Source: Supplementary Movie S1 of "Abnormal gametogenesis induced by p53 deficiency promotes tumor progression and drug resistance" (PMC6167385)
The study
The authors compare cells with and without the tumour suppressor p53, using knockout mice, cultured bone marrow-derived cells and human cancer cell lines, and ask whether p53 affects the appearance of cells with germ cell features.

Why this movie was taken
It follows large round cells over time in culture. It is most likely p53-/- mouse bone marrow-derived cells in semisolid medium (2.7% methyl cellulose, high-glucose DMEM, 10% serum). This is not certain: the main text cites Movie S1 for these cells, but the supplement's list gives S1 as p53-/- HCT116 human colon cancer cells in regular medium and puts the bone marrow cells under S2. A semisolid HCT116 culture is also possible. Single panel, greyscale transmitted light; no fluorescent marker is shown. The paper does not identify the rod-shaped objects in the field. Frame interval, total duration and scale are not given; no clock or scale bar is visible in the two frames checked.

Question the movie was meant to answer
What happens over time to individual large round cells in this culture?

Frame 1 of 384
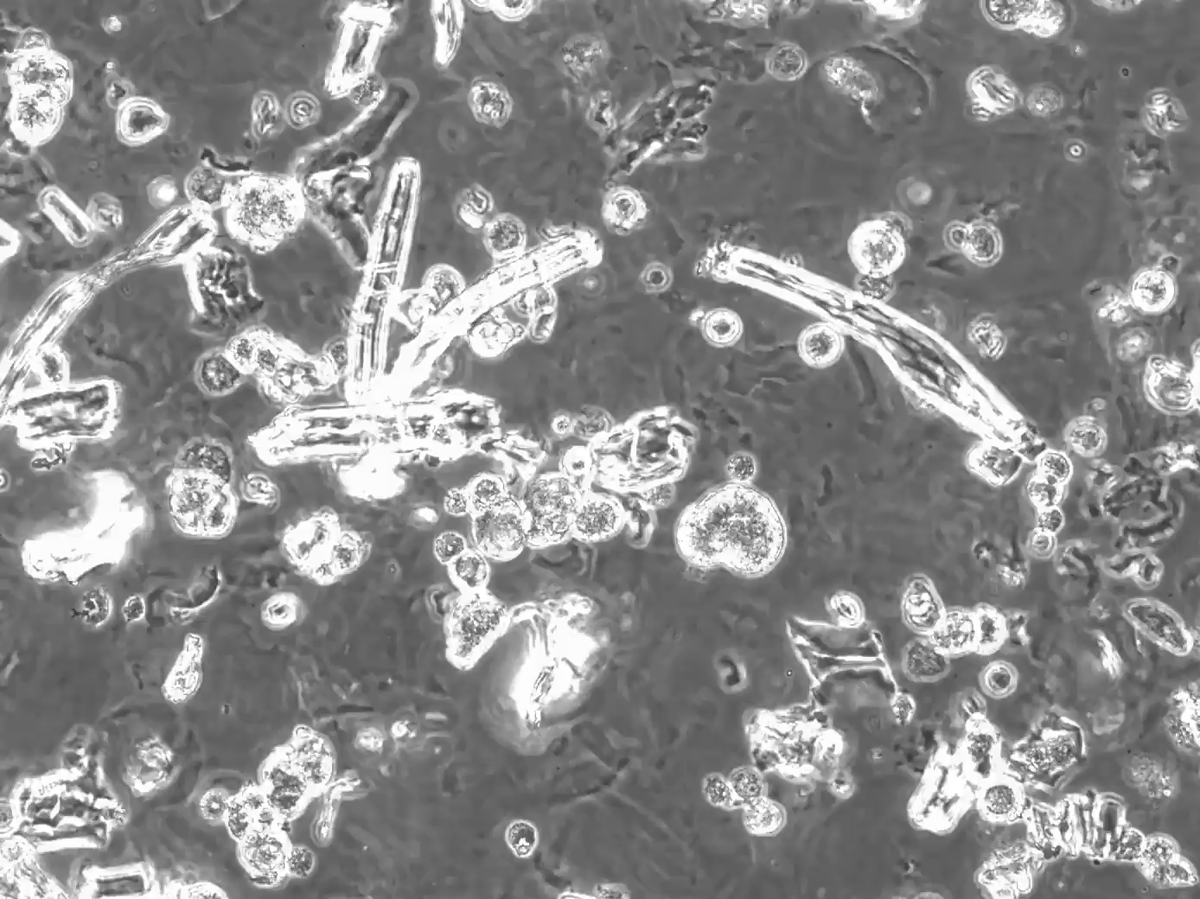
This culture holds cells without p53, most likely mouse bone marrow-derived cells in methyl cellulose. One of the study's other films fits the description of HCT116 colon cancer cells in ordinary medium; its cells spread and join into sheets with no rods among them, unlike these, so that culture is unlikely here. HCT116 in semisolid medium is not excluded. p53 is a transcription factor that normally responds to DNA damage or failed division by arresting the cell cycle or triggering apoptosis. Without it, damaged or polyploid cells can survive and keep cycling, and the study asks whether cells with germ cell features then appear. The movie follows what individual large round cells do: divide, fragment, fuse, shed smaller cells or die.

At the start the population is very mixed. Small round cells lie singly or in clumps and chains, and few if any are clearly spread, as expected with poor adhesion or a viscous medium. The most conspicuous large body, several times wider than its neighbours, has coarsely granular contents, a smooth border indented on one side and a small round cell against the other. It could be a polyploid giant cell, a large phagocyte, a compact cell cluster or a degenerating cell; its bright rim is partly phase halo, so it does not establish an oocyte-like coat. Some shrunken, irregular bodies are probably dead cells. The rods have a lengthwise grain and cross-breaks and may be tissue fibres carried over with the marrow, but they remain unidentified. One frame cannot show whether the contacting cells are budding, fusing or merely touching.

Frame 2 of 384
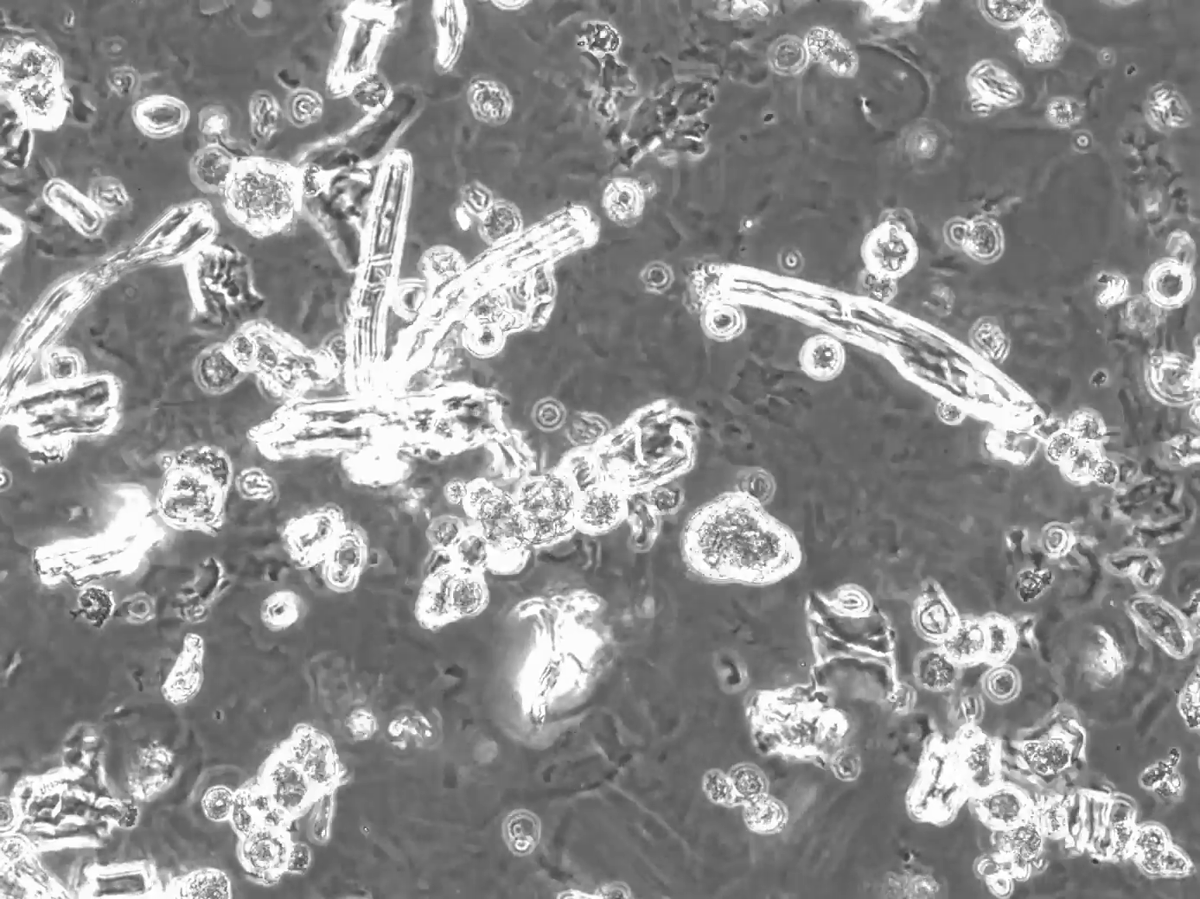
The large body is behaving like a living, deformable cell. Its indented, rounded outline has become a blunt triangle with a broad lobe pushed out on the side away from the neighbouring clump, while its centre has barely shifted. Its granules now sit centrally inside a wider clear margin, although halo exaggerates that rim. Probably actomyosin contracts part of the cortex and drives granule-poor cytoplasm into the lobe, as in amoeboid cells. The smooth, continuous outline fits one giant cell or syncytium better than the cluster or inert remnant considered earlier, and argues against a stiff oocyte-like coat. The small cell remains at its edge, with no sign of fusion or release.

Smaller cells are also rearranging while most rods barely move, so bulk drift cannot explain it all. The upper cells of the chain at the curved rod's end swing sideways and bunch together, leaving the last round cell behind, so that link was a loose contact. A granular cell has moved away from the bright mass toward its neighbours. Active crawling, adhesion or local flow could contribute.

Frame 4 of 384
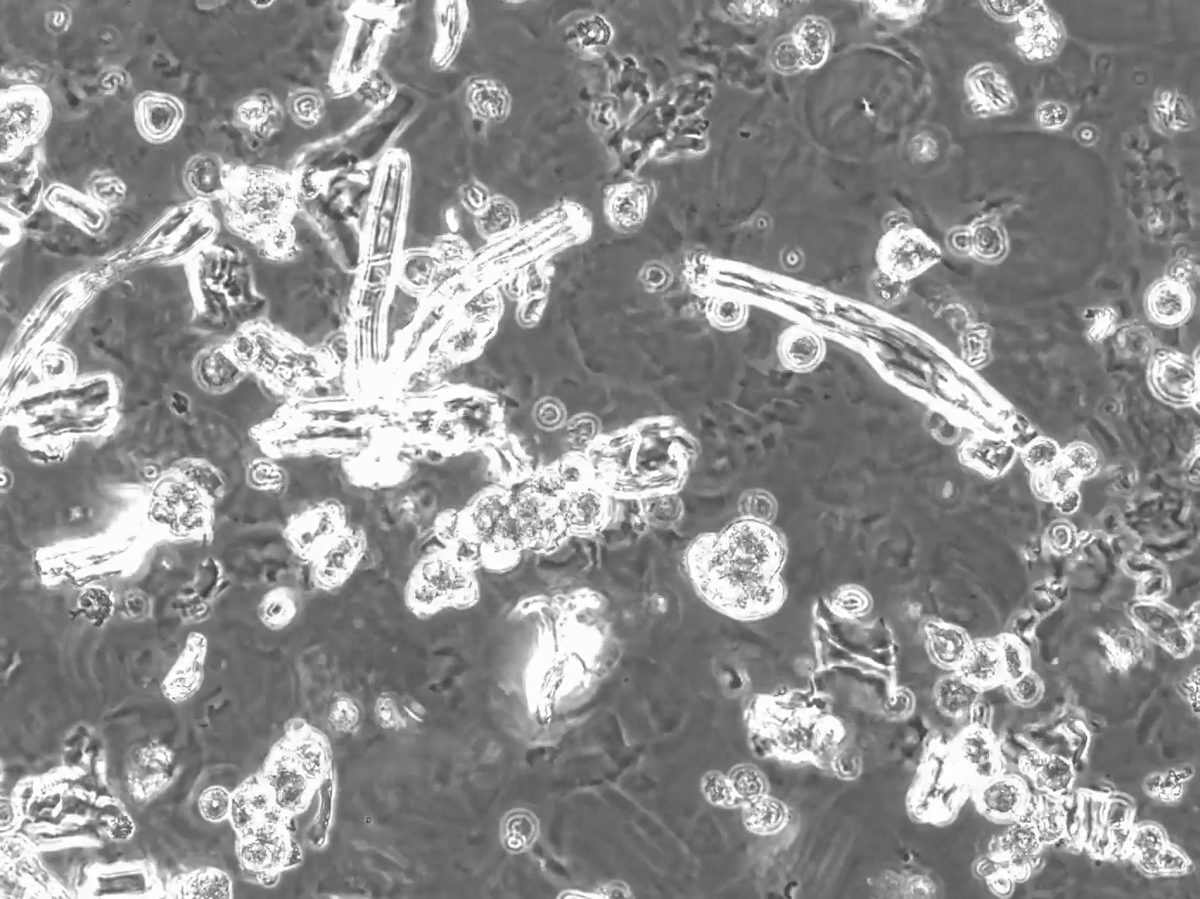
The large body keeps reshaping instead of settling into one form, so its surface is probably under continuous, shifting contractile tension. The broad lobe first swings around toward the body's lower flank and shortens. The outline then becomes heart-like, with a rounded lobe beside the small neighbour and clefts on both flanks. Granular material now fills that new lobe, so contents as well as clear cytoplasm are being redistributed. Local actomyosin contraction with bulging where the cortex is weaker would explain this. The new clefts weaken my earlier preference for one giant cell: several tightly joined cells changing places, or an early furrow, could look the same. Nothing has separated, and the small cell is still attached or touching.

Shape change is not unique to the giant body. A round cell near the curved rod becomes pointed on one side, and the bright granular cell near the rod cluster pushes out a knob. The curved rod and a cell at its side shift together, probably carried passively or pulled by attached cells.

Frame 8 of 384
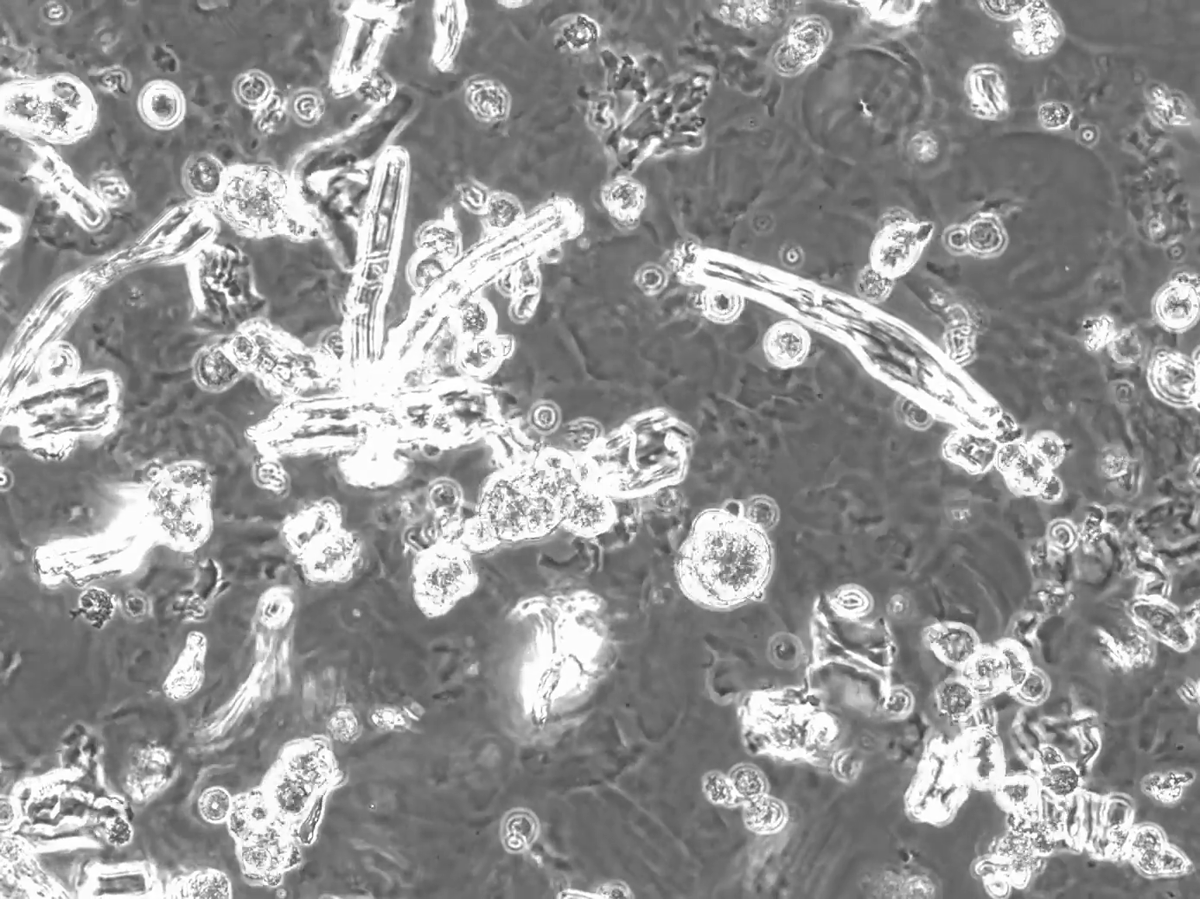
The giant body's clefts were reversible. The heart shape became two-lobed, then closed to an almost smooth circle, which argues against the early furrow I raised. A broad, granule-poor lobe then swelled from the side opposite the small neighbour and was gone by the next frame, leaving a rounded body with small surface bumps. Such transient lobes fit blebbing: cortical contraction raises internal pressure, cytoplasm bulges where membrane and cortex hold weakly, and a rebuilt actin cortex pulls it back. The recovered outline again favours one cell or syncytium, though a tight cluster that compacts could also round up.

It has not visibly divided, and its small neighbour stays beside it. Another small round cell now lies nearby, but it first appeared faintly, away from the body, so it probably came into focus rather than being shed.

In the clump near the rod cluster, boundaries between cells have become harder to see, suggesting compaction; fusion is possible but unproven. Another large granular body has moved in at the field's edge.

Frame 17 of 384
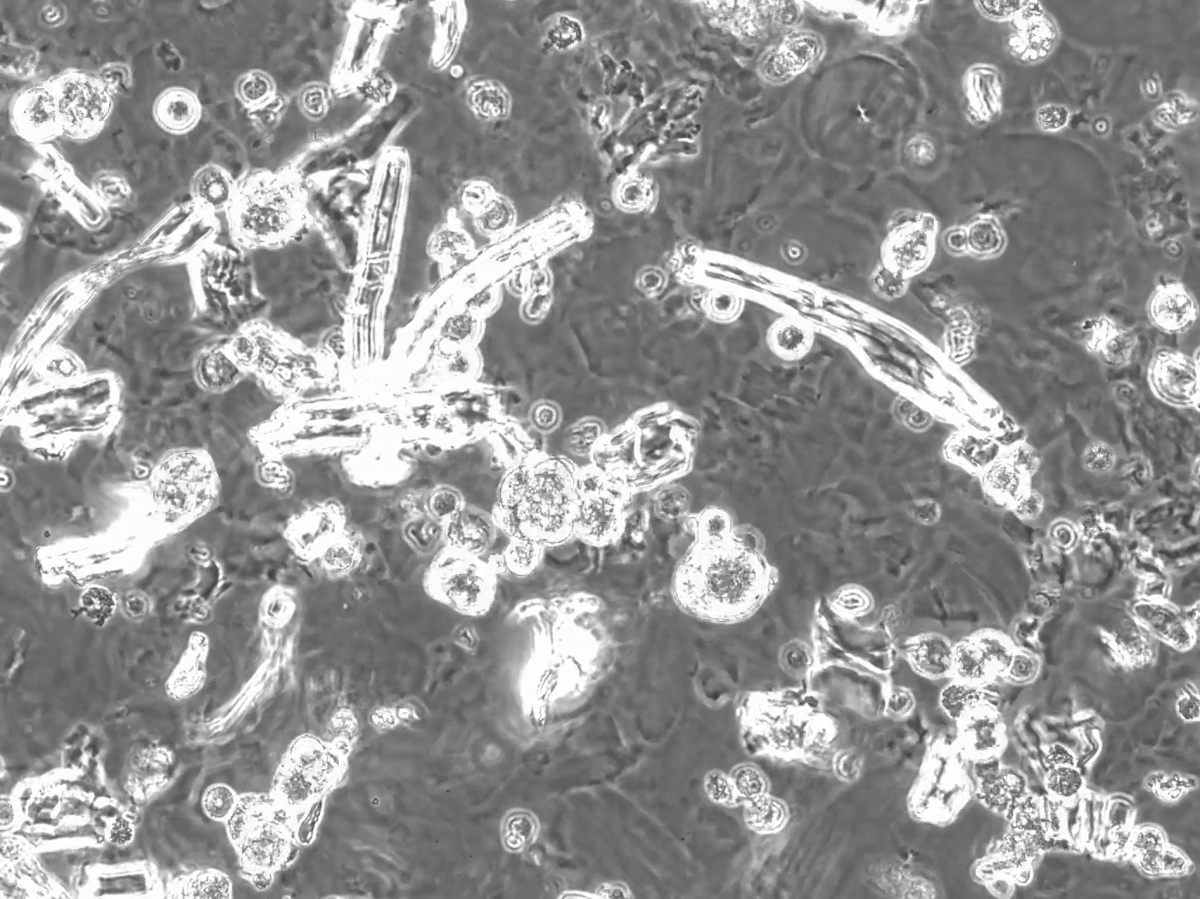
The giant body can break and remake contact with its neighbour, so the two were probably touching rather than joined by a stable bridge. It stretches into a pear shape, with a tapered lobe extending away from the small cell, then rounds up with a clear gap between them before bulging back into contact. Such rapid, reversible changes again suggest a contractile, weakly anchored cell cortex. By the end, a small round body sits on a short neck, with another partly hidden beside it. One may be the original neighbour; the other could be a bleb, a bud or a cell coming into view, and no release is visible.

The clump near the rod cluster now resolves into rounded granular units with clearer borders, which weakens my earlier suggestion of compaction or fusion. Other granular bodies, including those at rod ends, also round up. Cortical tension probably outweighs adhesion there, but this alone does not show entry into mitosis, and no division is clear.

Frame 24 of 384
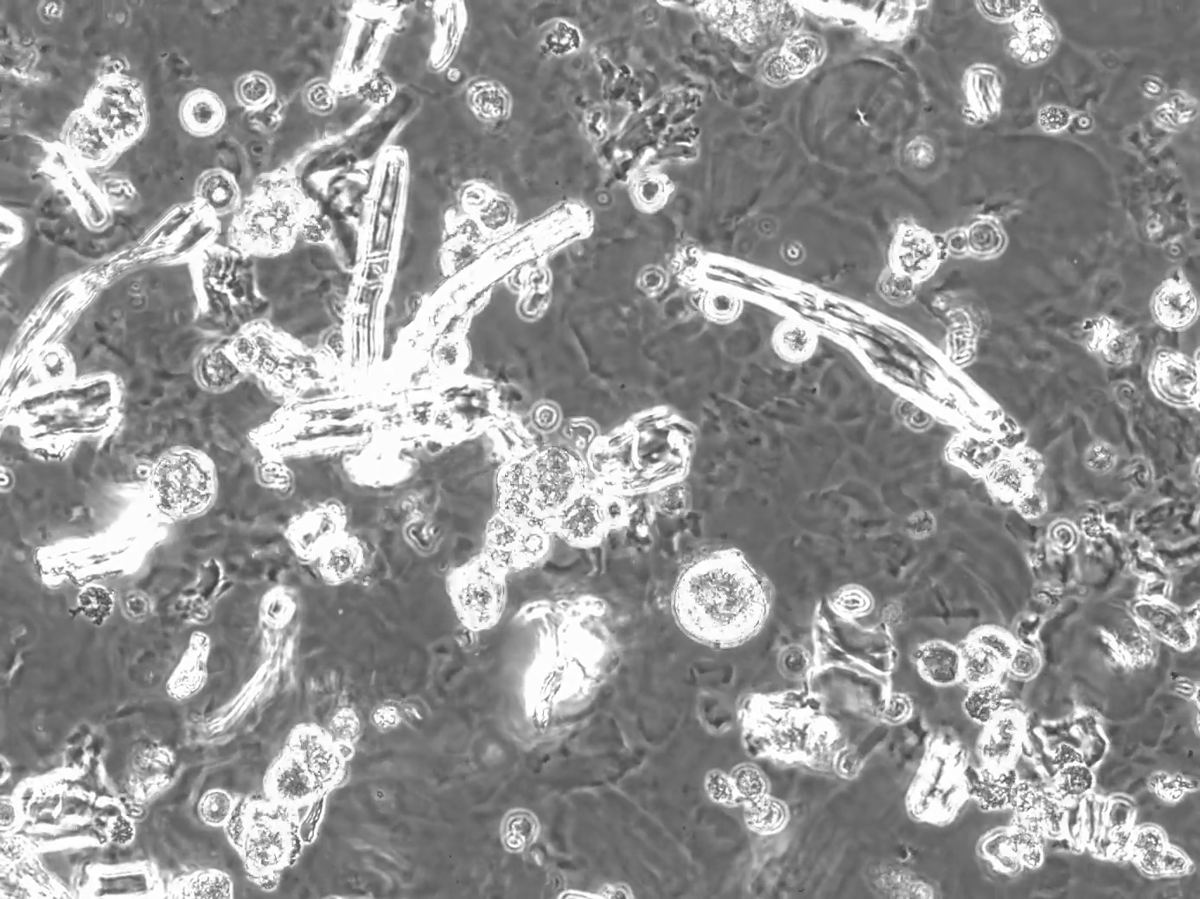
The giant body has taken back its protrusions and settled into a nearly smooth sphere, with granules in the middle and a clearer margin. The small bodies at its edge first merge into its outline, then shrink to low bumps, leaving only a slight cap, and no freed cell appears nearby. If they were blebs, a rebuilt actomyosin cortex has probably pulled them in. If one was the original neighbour, it may have been engulfed, fused or slipped above or below the giant body. I cannot tell these apart, but this interval gives no support for shedding. The round shape also lasts longer than earlier ones, suggesting more even cortical tension; mitotic rounding is possible, but no division is visible.

Smaller cells near the rod cluster gather into a lobed chain, consistent with movement plus adhesion. A two-lobed granular body near the field's edge shifts and turns without splitting, so its lobes alone do not show cytokinesis. Granular bodies at the rods keep pushing out and retracting lobes.

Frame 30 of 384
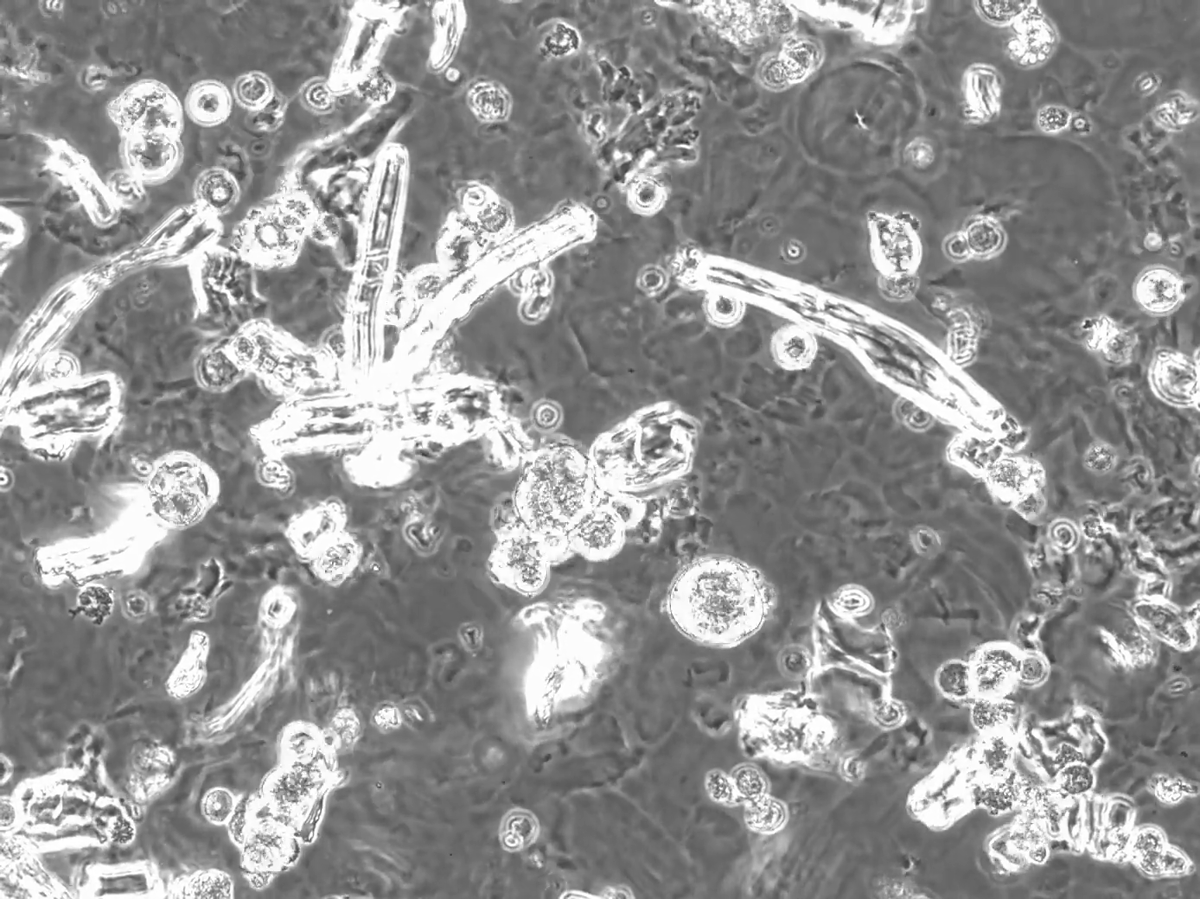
The giant body holds its rounded form, so its cortical tension now seems more evenly balanced than during the earlier lobing. Only small bumps change along its flanks; it neither divides nor clearly sheds a cell, and lasting mitotic rounding is still only one possibility.

Other granular bodies remain mechanically active. The chain near the rod cluster draws up its trailing cell and becomes a compact group around one large, clearly outlined body. Adhesion plus contraction would explain this; fewer visible boundaries could mean fusion, but overlap would look the same. Near the curved rod, a granular cell becomes spindle-like and parts from the neighbouring pair, so that contact was reversible.

Beside the upper rods, a two-lobed body moves and turns, with a deepening waist between a large and a small lobe. Unequal cytokinesis, budding or two adherent cells all fit. A ring appears within a granular body at a nearby rod end, perhaps a vacuole, an engulfed cell or one lying over it.

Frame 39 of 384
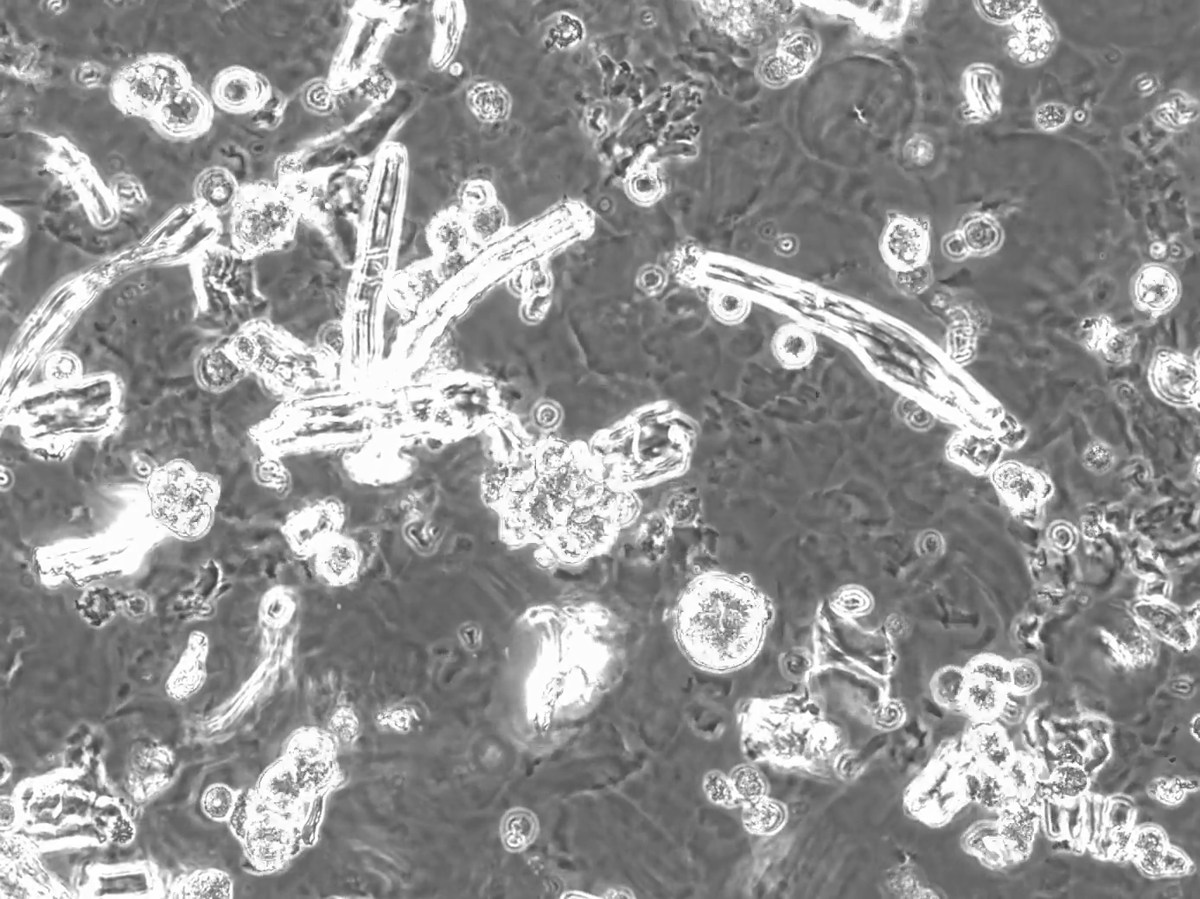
The clump beside the rod cluster changes from a few large, rounded units into one mulberry-like mass. Its units first draw together until their borders are hard to follow, then many small, rounded lobes appear across the surface and around the edge. Adhesion followed by widespread cortical blebbing would explain this order. Separate cells rounding up within a tight aggregate would look similar, as would a syncytium dividing into cells. Apoptotic blebbing is also possible, because caspases can act without p53, but no clear breakup into fragments is visible. The granular body at the nearby bright rod also becomes scalloped, then rosette-like, so the behaviour is not confined to one clump.

The giant body stays round, with only small edge bumps and no division. The spindle-like cell near the curved rod rounds up again, so its elongation was reversible. The two-lobed body turns without separating, which gives no support yet for completed cytokinesis. The ring at the other rod end disappears, making a stable vacuole less likely.

